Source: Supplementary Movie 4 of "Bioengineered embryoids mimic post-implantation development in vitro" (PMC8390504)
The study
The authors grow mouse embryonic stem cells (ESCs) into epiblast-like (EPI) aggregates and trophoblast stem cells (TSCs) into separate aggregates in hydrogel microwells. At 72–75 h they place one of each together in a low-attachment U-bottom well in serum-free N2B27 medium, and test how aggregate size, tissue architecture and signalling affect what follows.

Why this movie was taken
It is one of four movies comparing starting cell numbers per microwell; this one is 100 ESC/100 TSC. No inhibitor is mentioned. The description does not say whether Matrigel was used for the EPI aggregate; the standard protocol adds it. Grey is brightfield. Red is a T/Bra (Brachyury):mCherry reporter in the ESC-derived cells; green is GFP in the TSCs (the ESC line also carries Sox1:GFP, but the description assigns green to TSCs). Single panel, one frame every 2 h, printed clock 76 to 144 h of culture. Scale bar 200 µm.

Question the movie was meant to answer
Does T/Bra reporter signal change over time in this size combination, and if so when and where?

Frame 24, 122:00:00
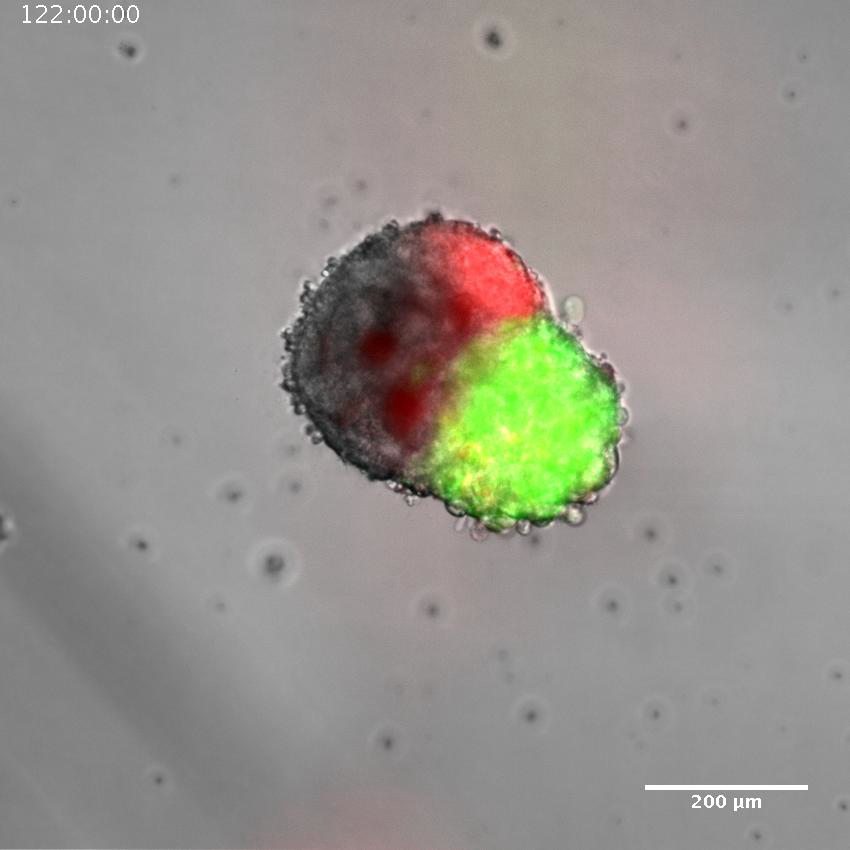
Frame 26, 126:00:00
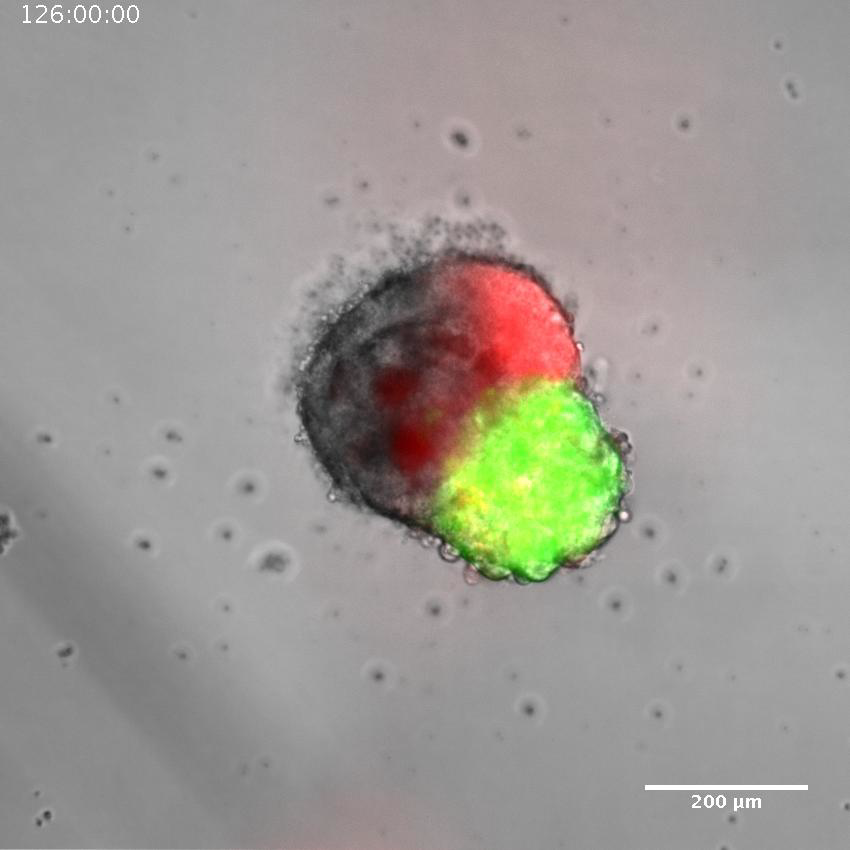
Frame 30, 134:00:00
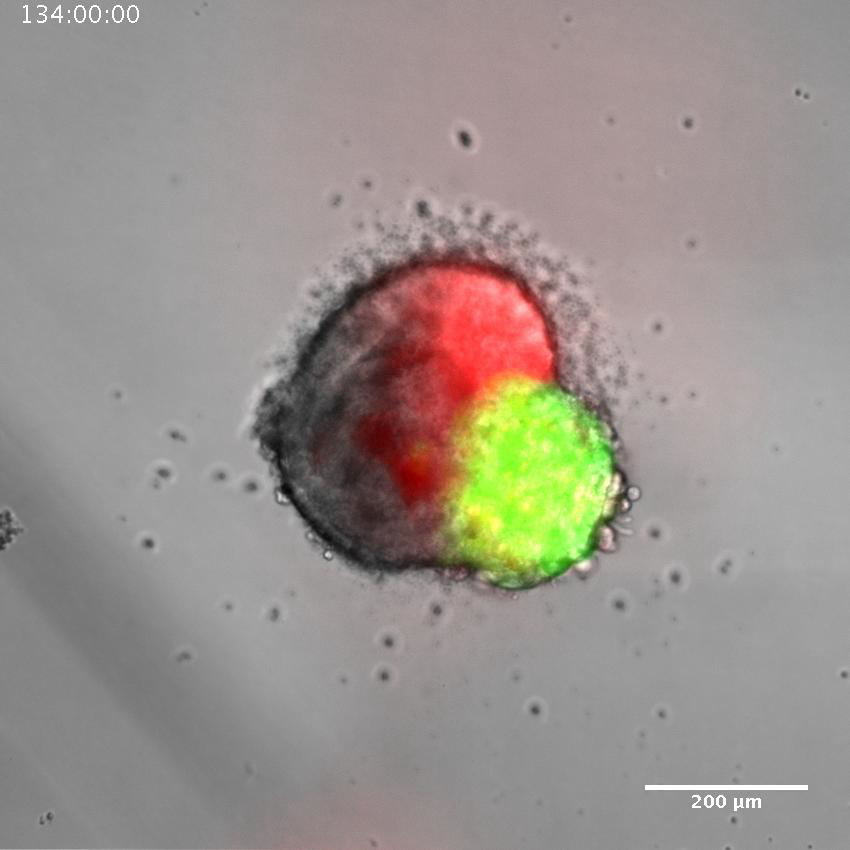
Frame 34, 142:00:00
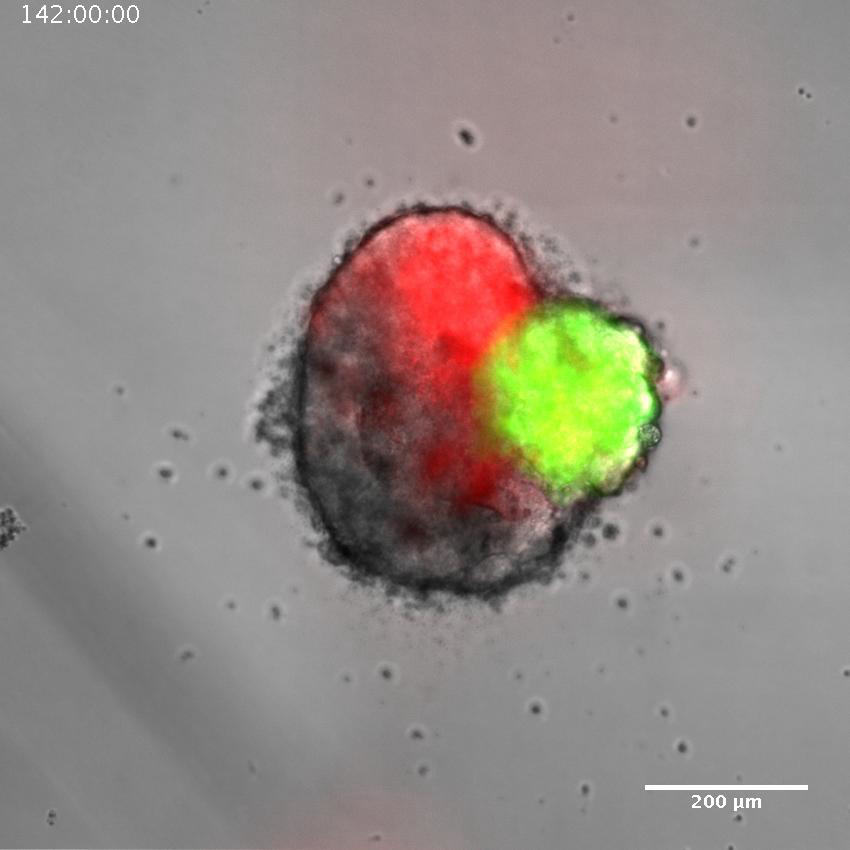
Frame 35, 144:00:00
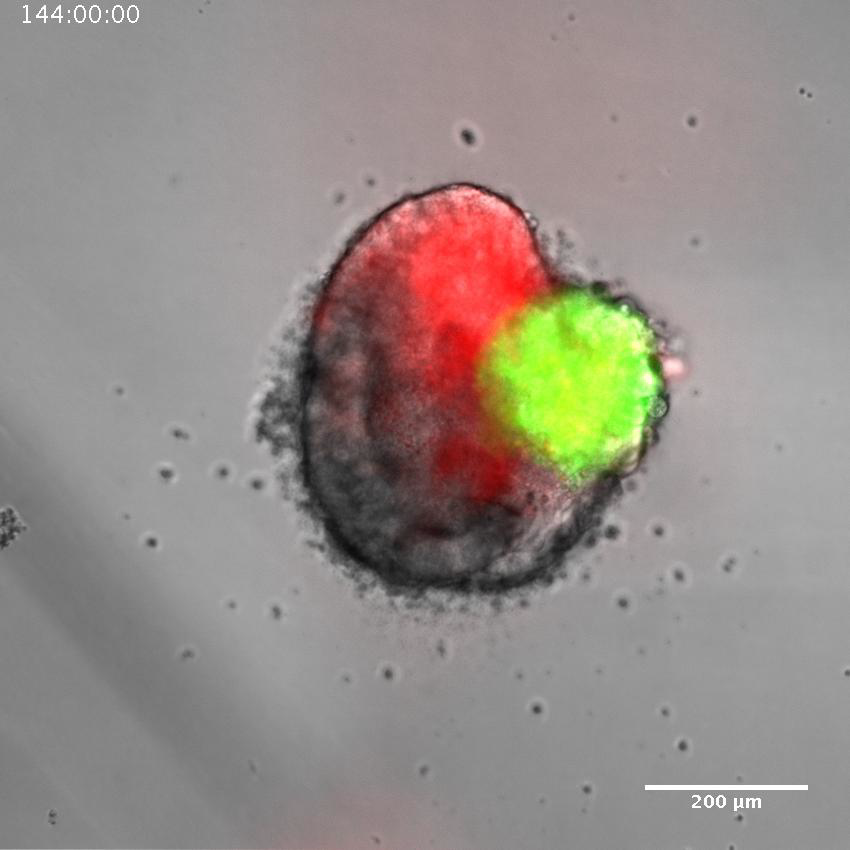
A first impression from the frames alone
Faint, thin and patchy T/Bra signal appears late beyond the strong domain, partly hugging the outer wall. Seen: from about 136-138 h weak patchy signal lies beyond the strong domain, and at 142-144 h a thin brighter line follows the outer wall on the side away from the TSCs, with greyer tissue between it and the strong domain. Haze is low and rather even at this time. Known: in the embryo, mesoderm leaves the streak and spreads as thin wings between epiblast and the outer layer; Brachyury falls as many cells move away. Inference: this could be weakly positive cells moving as a thin layer, recruitment along the wall, or light scattered from the bright domain and newly exposed by the 140-142 h turn. The notes describe dimmer adjoining signal but not its possible thin, wall-hugging form.

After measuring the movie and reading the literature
A thin T-reporter strip along the outer wall
In two of six mouse embryo-model movies, a faint strip of gastrulation-gene reporter signal lies along the outer wall, separated from the bright main patch by dimmer tissue; what the cells are and how they got there was not tested.

What could not be tested comes first. There are no optical sections, no markers and no tracked cells for this strip, and I did not run a green-channel scatter control. Identity and mechanism are therefore inference.

What is seen: in 2 of 6 movies, one embryoid each, weak T/Bra signal follows the outer wall with dimmer tissue between it and the core of the strong domain. In the main movie, red minus blue along an inward line gives 71, 31, 126 at 142 h and 66, 20, 112 at 144 h. The patch is about 20 µm wide, is also peaked along the wall and fills only 3 of 60 angular sectors. It does not ring the embryoid.

Against this, the peak overlaps the dark refracting rim. It appears in one step with a turn of about 24 degrees and a focus change. For it, the same test gives no wall peak in any of the 5 frames from 132 to 140 h, with bright domain and haze already present. I think tissue is likelier than optics, about 75%. I do not accept that the strip is shown to appear late; the turn may have exposed it. The patchy 136-140 h signal is a graded skirt, and a line below the patch has a second, deeper bump.

Movie 5 is the stronger case: 6 of 6 tested frames from 153 to 173 h, 0 of 4 earlier. The strip is long and bounded by dark lines in brightfield; at 161 h red falls from 197 to 13 and rises to 57. There the domain first touches the wall, then a reporter-low band opens. In this one embryoid that suits splitting or leaving-behind at least as well as migration; no advancing front was seen.

Other movies do not repeat it clearly. Movie 3 has unclassified hits at 122-126 h and none in 9 later frames; Movie 6 has hits in 2 of 9 frames, Movie 8 in 1 of 8; Movie 7 is spoiled by a fibre. Four movies were not opened.

The source paper does not report the strip in the text and Figs 2-4 that I opened. It reports laminin loss with T/Snai1 cells at 120 h; Supplementary Figs 5, 7 and 8 were not available. The nearest result is Bry-positive wings in iETX embryos. Peripheral T-Bra cells that separate without added endoderm are known in gastruloids. What is left is a new case in EPI/TSC embryoids, with a reporter-low band between strip and core.

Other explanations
Two questions, kept apart.
WHAT IS THE SIGNAL (main movie)? Tissue about 75%. Scatter or wall lensing about 20%: for, the peak overlaps the dark rim and focus changed; against, non-monotonic profile and 0 of 5 earlier frames with a wall peak. Compression colour bleed about 5%: main patch is 16-19 px wide in two frames but faint edges are blocky. In Movie 5, optics under 5%.
IF TISSUE, HOW DID IT GET THERE? (a) Left behind or split off as the tissue between loses reporter or another layer intervenes, about 40%: for, Movie 5 order of events (n=1); against, mCherry persistence unknown. (b) Spreading as a mesoderm-like wing, about 25%: for, strip extends from the domain's edge, and the paper reports laminin loss with T/Snai1 cells at 120 h; against, no advancing front or tracked cell in either movie. (c) Local new expression, about 15%, untested. (d) Other or mixed, about 20%.
Separately: main-movie strip already present and merely exposed by the turn, about 55%; compatible with any of a-d.

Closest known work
Nearest: PMC7883308 (opened, passages): iETX embryos form a Bry-positive layer and 'wings' between ES compartment and VE-like layer, with laminin loss and Snail. Same: thin peripheral Bry layer beyond a posterior domain in an ESC/TSC model. Differs: fixed sections and an added VE-like layer. 
PMC9033300 (opened, passages): in gastruloids T-Bra-positive cells sit at the periphery around E-cadherin islands, and E-cad-negative cells flow backward along the periphery and separate. Same: peripheral T cells with no added VE. Differs: Chi-pulsed ESC-only aggregates. This already takes away most of the 'no VE needed' novelty.
PMC6450669 (opened, passages): Brachyury falls as cells move anteriorly in mouse mesodermal wings.
PMC3704669 and PMC9189523: abstract openings only.
Left as new: only the strip in an EPI/TSC embryoid, in 2 movies, with a reporter-low band between strip and core (opening over time in 1 of them).

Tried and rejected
First wall-peak detector: too permissive inside bright domains and crashed on Movie 5. Second run returned nothing. The stricter version with its thresholds set after seeing the main-movie strip was used, so its counts are descriptive, not an independent test. Movie 7 rejected for the red fibre. Red-only view unhelpful because brightfield is added to red. Dark-red EPI core ignored: present from the first frames. 'Late appearance' and 'cells migrate along the wall' were dropped as claims.

